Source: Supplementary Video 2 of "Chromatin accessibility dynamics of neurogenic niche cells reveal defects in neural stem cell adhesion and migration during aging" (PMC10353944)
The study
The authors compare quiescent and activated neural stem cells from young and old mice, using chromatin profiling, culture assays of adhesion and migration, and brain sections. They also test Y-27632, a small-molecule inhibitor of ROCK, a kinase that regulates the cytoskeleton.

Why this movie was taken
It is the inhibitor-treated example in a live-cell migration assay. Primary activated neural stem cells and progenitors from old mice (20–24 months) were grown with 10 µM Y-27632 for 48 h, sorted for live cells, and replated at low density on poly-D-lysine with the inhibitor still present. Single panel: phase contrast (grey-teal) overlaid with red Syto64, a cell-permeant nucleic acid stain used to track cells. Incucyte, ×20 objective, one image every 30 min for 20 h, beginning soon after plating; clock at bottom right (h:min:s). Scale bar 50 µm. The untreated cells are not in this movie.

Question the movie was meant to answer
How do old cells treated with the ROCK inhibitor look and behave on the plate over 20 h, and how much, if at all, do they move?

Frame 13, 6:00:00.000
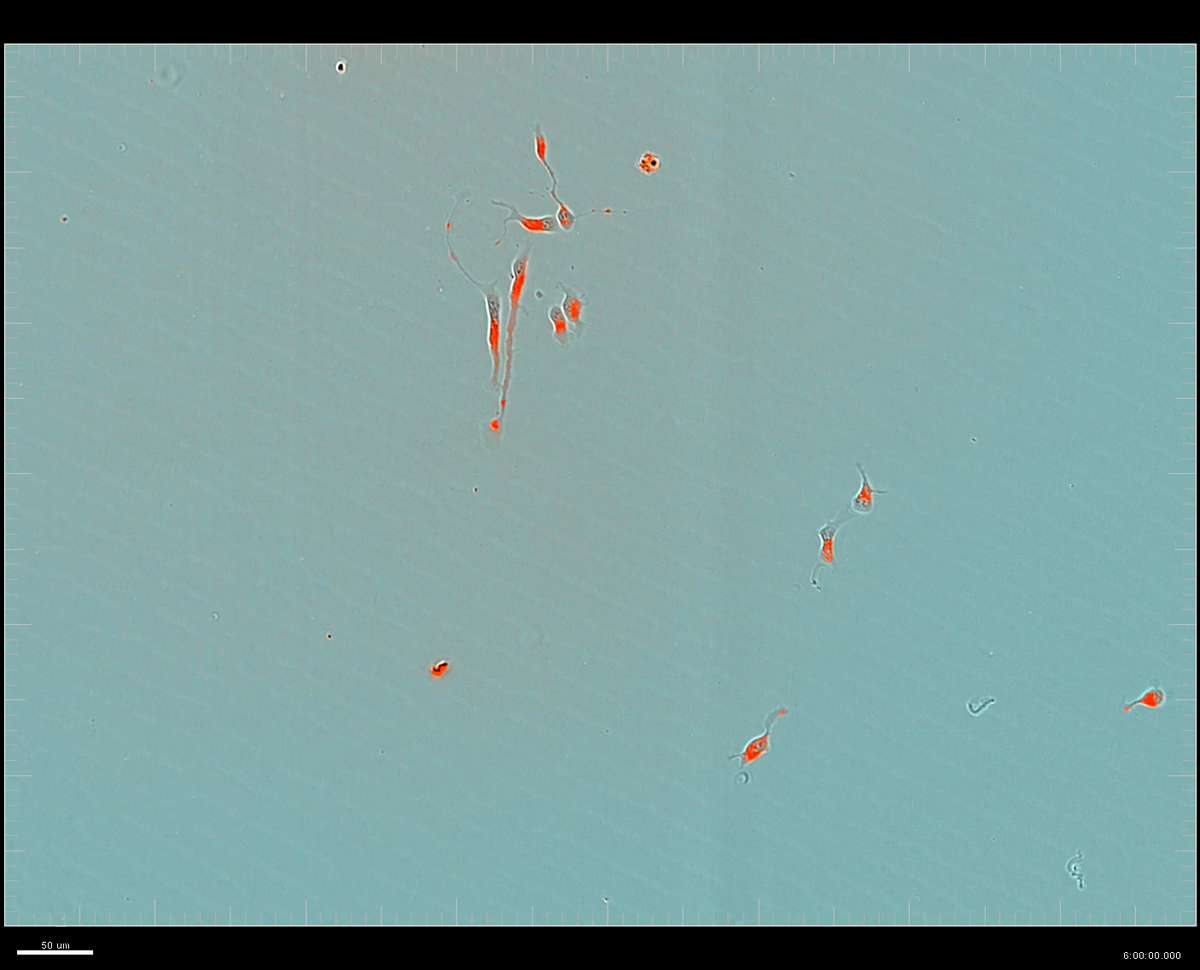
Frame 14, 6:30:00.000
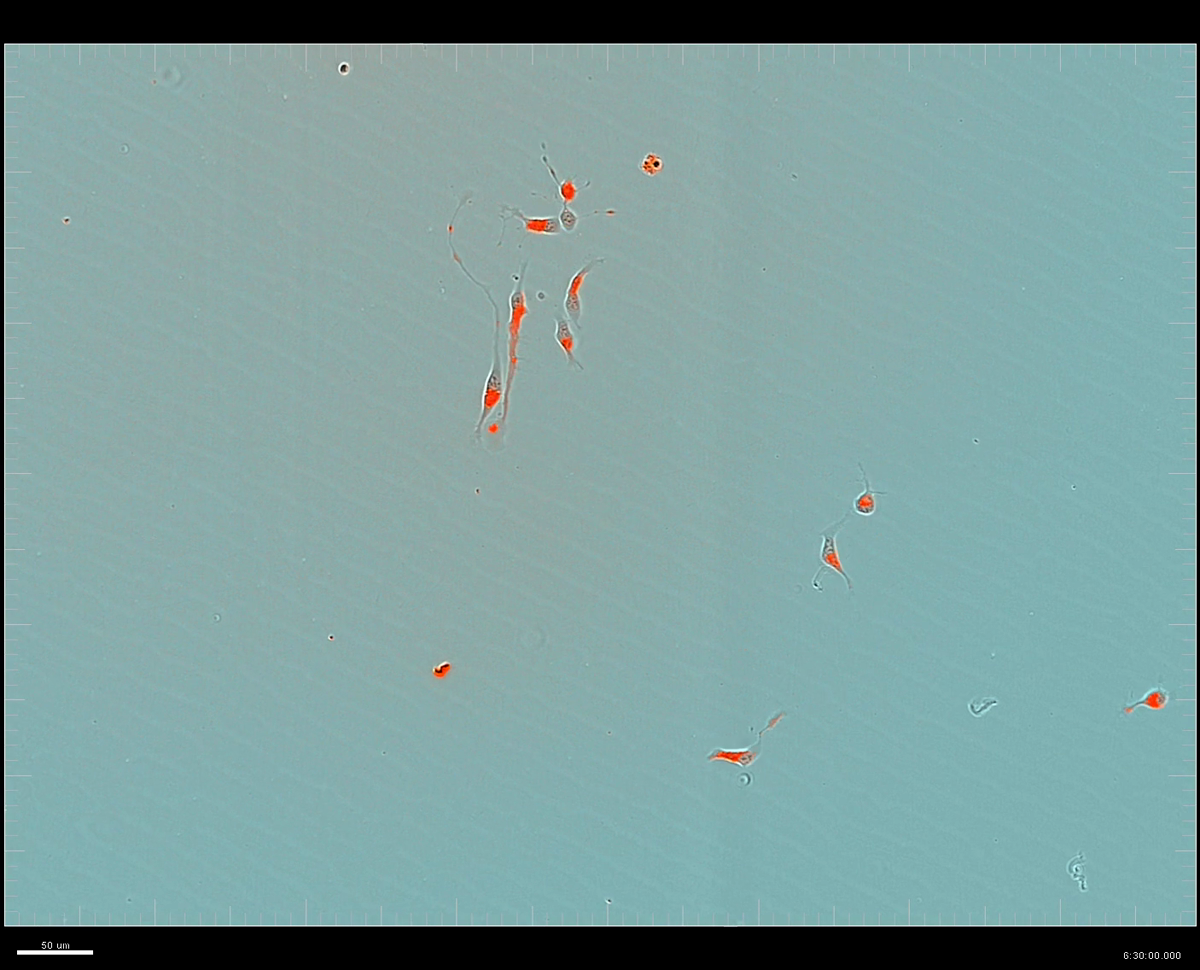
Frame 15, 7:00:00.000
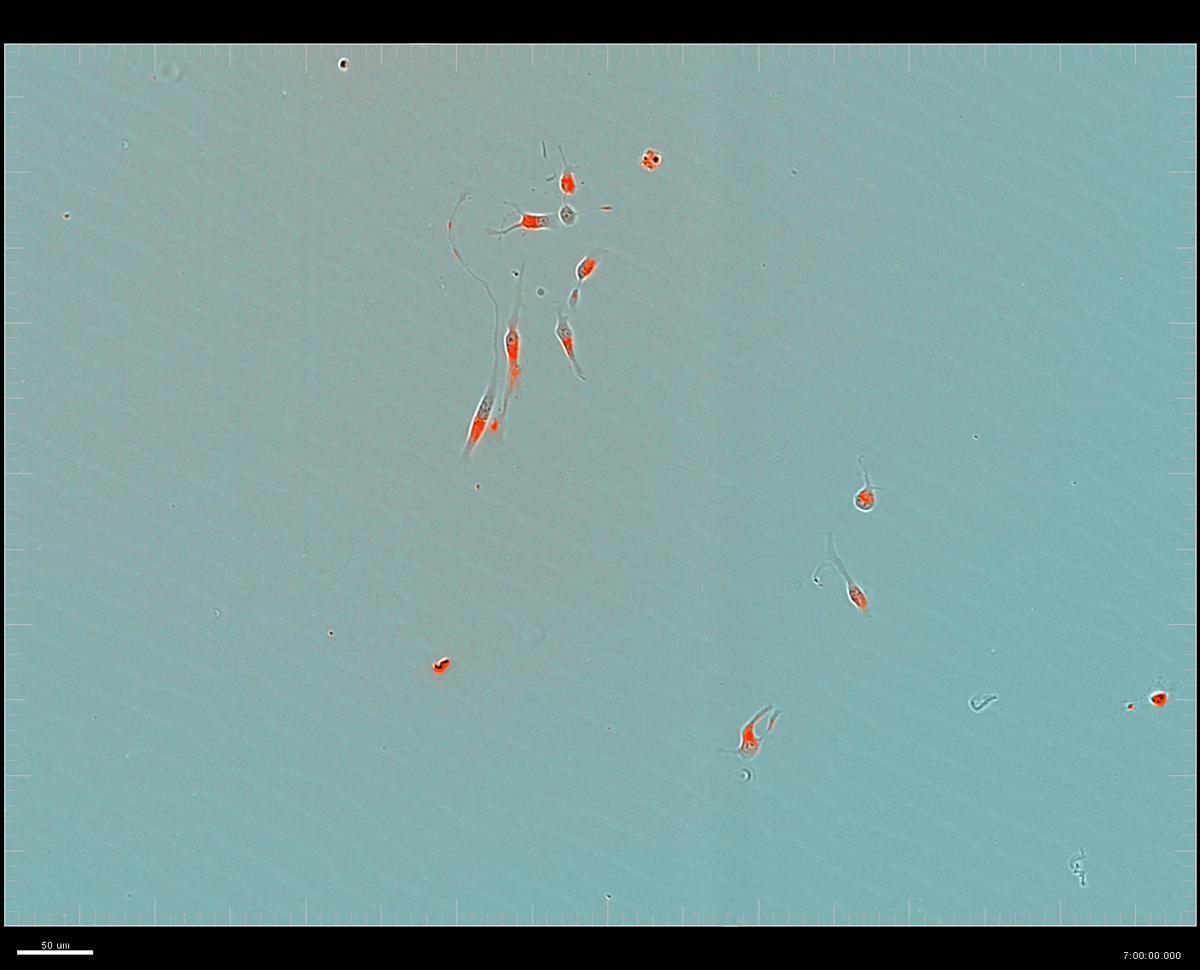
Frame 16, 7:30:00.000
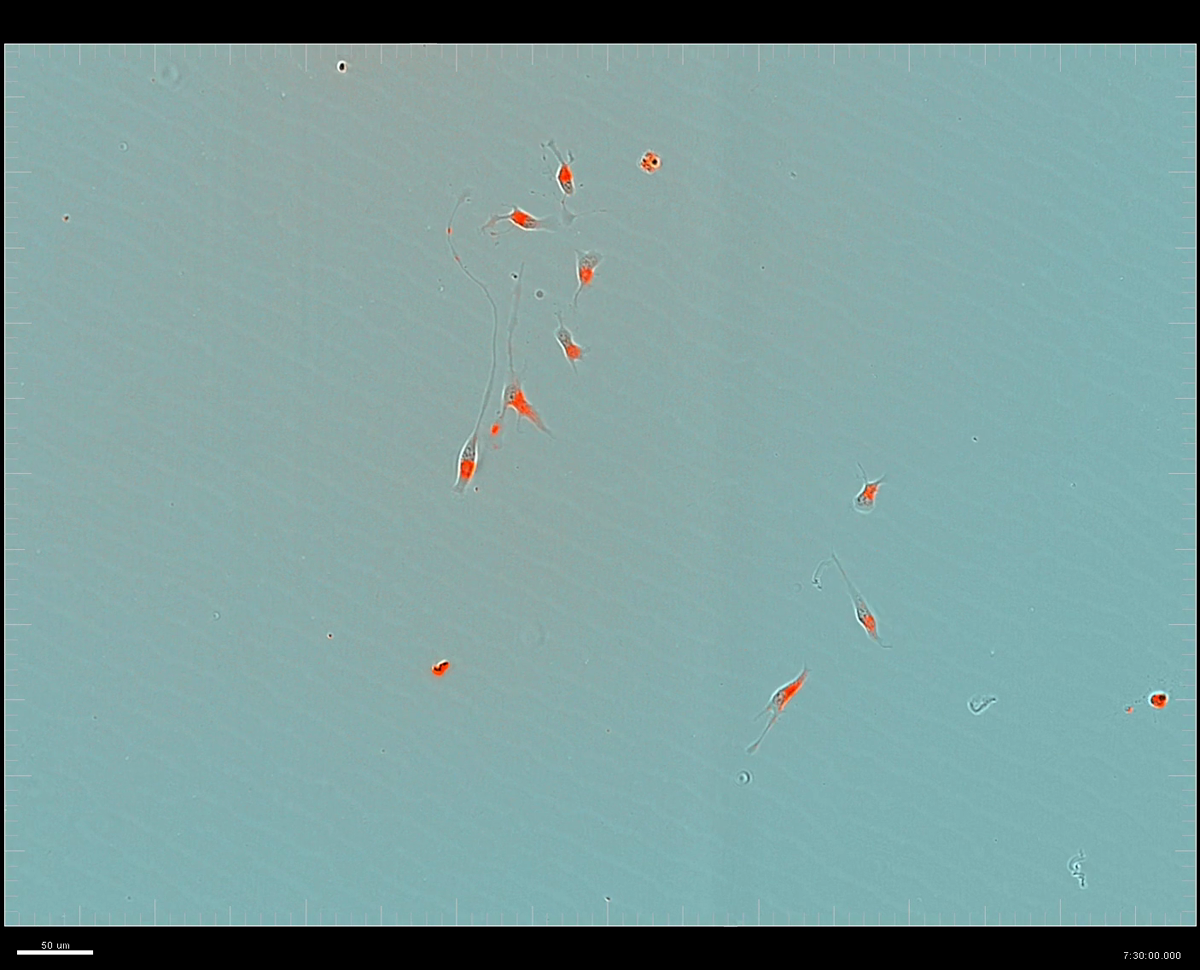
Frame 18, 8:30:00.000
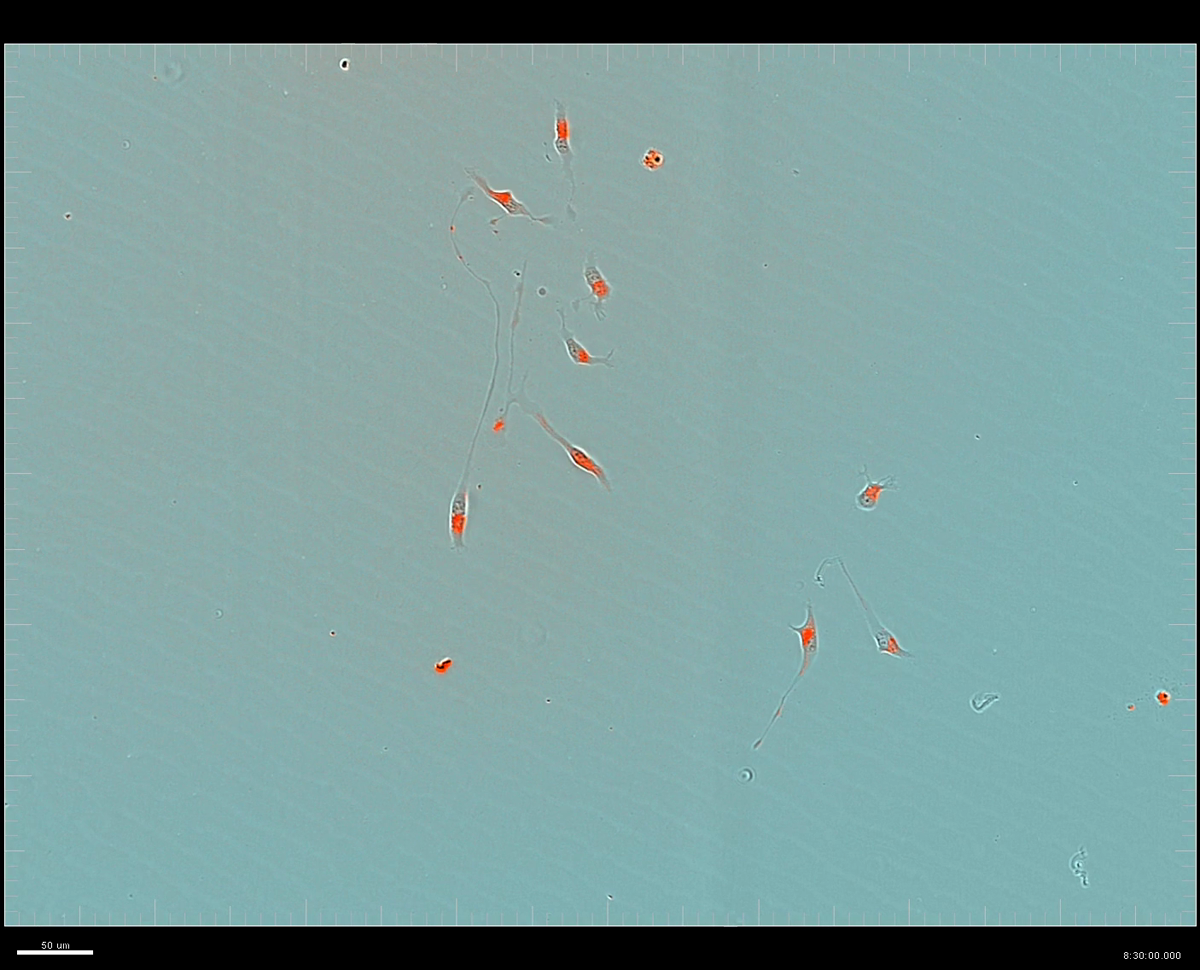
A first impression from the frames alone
Stained mass and pale body may have been assigned the wrong way round: the leading mass could be the nucleus. Seen: by frame 28 the first mover's stain is a round, textured, sharply bounded disc ahead of a granular pale zone. Just after the apparent division, the stained masses lie outward and the pale bodies face each other. Established: Syto64 binds DNA as well as RNA, and chromosome sets separate away from the cleavage plane. Inference: the stain may be the nucleus and the pale body an organelle-rich zone. That would make these cells move nucleus first, unlike the usual order in migrating neuroblasts. Against this, the early stain fills thick processes and the pale body has nucleolus-like dark spots.

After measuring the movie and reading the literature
Red stain marks cytoplasm; pale body likely nucleus
In this movie of inhibitor-treated old mouse neural stem cells, all 9 living cells counted in one frame show a pale, spotted, nucleus-like body outside the red dye, so the dye very probably marks cytoplasm and the cells are probably not moving nucleus-first, although no DNA marker was used.

The first reader asked whether two parts of these cells had been labelled the wrong way round: could the red, leading mass be the nucleus, so that the cells move nucleus-first? The test that would settle it, a DNA marker in the same cells, is absent. What follows is inference from shape and behaviour.

What the reader saw is there. The first mover carries red ahead of a pale body in 14 of 14 frames, 17-30, and red falls to near background in the pale body. In one division-like event the daughters' red masses point outward from frame 14; at frame 13 the arrangement is less clear.

The interpretation does not hold. In frame 19, 9 of 9 living cells have a pale body with dark, nucleolus-like spots outside the red; in the untreated movie 10 of 16 are clear, 5 show a pale zone with uncertain spots and 1 is ambiguous. Two cells are more telling. In one, red separates into two pieces about 47 µm apart beside a single pale body, and is one piece again 30 min later; the distant piece is present at every threshold tried. A nucleus would not be expected to do that. In the other, red fills a process before the pale body enters; the body then travels through with red ahead and behind, leaving a red remnant without a pale body.

Some measurements went the other way. Five of 22 hand-placed box pairs read pale at least as bright as red, some because they missed. The isolated pale body in frames 14-15 has weak red, and red overlaps or borders the travelling body at frame 9. So the pale body is much less stained, not proven unstained. Round red masses do occur, but a mass pressed against a nucleus and in a spread cell can look round. Outward red at frame 14 is seen after chromosome separation and does not discriminate.

Why the dye prefers cytoplasm is untested. It was used at 10 nM; SYBR Gold at low dose prefers mitochondrial DNA and SYTO 13 labels cytoplasmic RNA. Neither is Syto64.

The paper uses the dye to follow cells; both Fig. 7a insets show the same layout without comment. Cytoplasm-first, nucleus-after movement is known from two-stroke neuronal migration. I claim it here for one tracked cell, not for all. Red-based tracks might jump when cytoplasm splits (inference; published tracks not tested).

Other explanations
(a) Red mass is the nucleus, pale body an organelle zone (first reader's inference): about 2-3%. For: dye class, round outline, outward masses in 1 division-like event. Against: splitting (1 cell), red-filled process and anucleate red remnant (1 cell), spotted body outside red in 9 of 9 cells.
(b) Cytoplasmic stain early, nuclear late: about 1%. For: the mass becomes rounder and paler. Against: the first mover's red mass and spotted body can be followed continuously through frames 15-30.
(c) Display or registration artefact: under 1%. Red lies on different sides of different cells in one frame. Early red is saturated by the display.
(d) The frame 12-14 event is two overlapping cells, not division: about 10%, separate from the identity question. One cell with one pale body at frames 9-10 favours division; no metaphase plate is resolved.

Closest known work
Nearest: PMC6143240 (passages opened). SYBR Gold, a cell-permeant cationic nucleic-acid dye, at high dilution labels mitochondrial nucleoids with weak nuclear stain; high doses and long incubation favour nuclei. Same: low-dose cytoplasmic label. Differs: different dye and cells, and incubation of an hour or less rather than 20 h.
PMC3599614 (passages opened): SYTO 13 labels cytoplasmic RNA as well as nuclear DNA in neurons. Same dye family; but nuclei stain.
PMC4289176 (passages opened): Golgi moves ahead of the nucleus in cerebellar granule neurons (two-stroke), and blebbistatin slows both. Same order of movement; differs in markers, cell type and in needing myosin II.
PMC12229862 (listing only, not opened): Rnd3 and RhoA/ROCK in SVZ neuroblasts; no conclusion drawn.
Left as new: only the practical note that Syto64 at 10 nM seems to mark cytoplasm in these two movies. The nucleus-first idea leaves nothing new.

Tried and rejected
Control-movie mitoses enlarged to ask whether chromosomes are red: cells round up and saturate, plate unresolved at 30 min, uninformative. Hand-placed boxes: 5 of 22 came out against the reading, several misplaced, not used. Roundness alone does not discriminate. My first tile count (17 of 17) counted cells twice and is replaced by the one-frame count. Four searches aimed at SYTO-dye localisation found nothing on Syto64 itself. Lead/trail order was counted in the first mover only; a second cell viewed in a check was not scored.

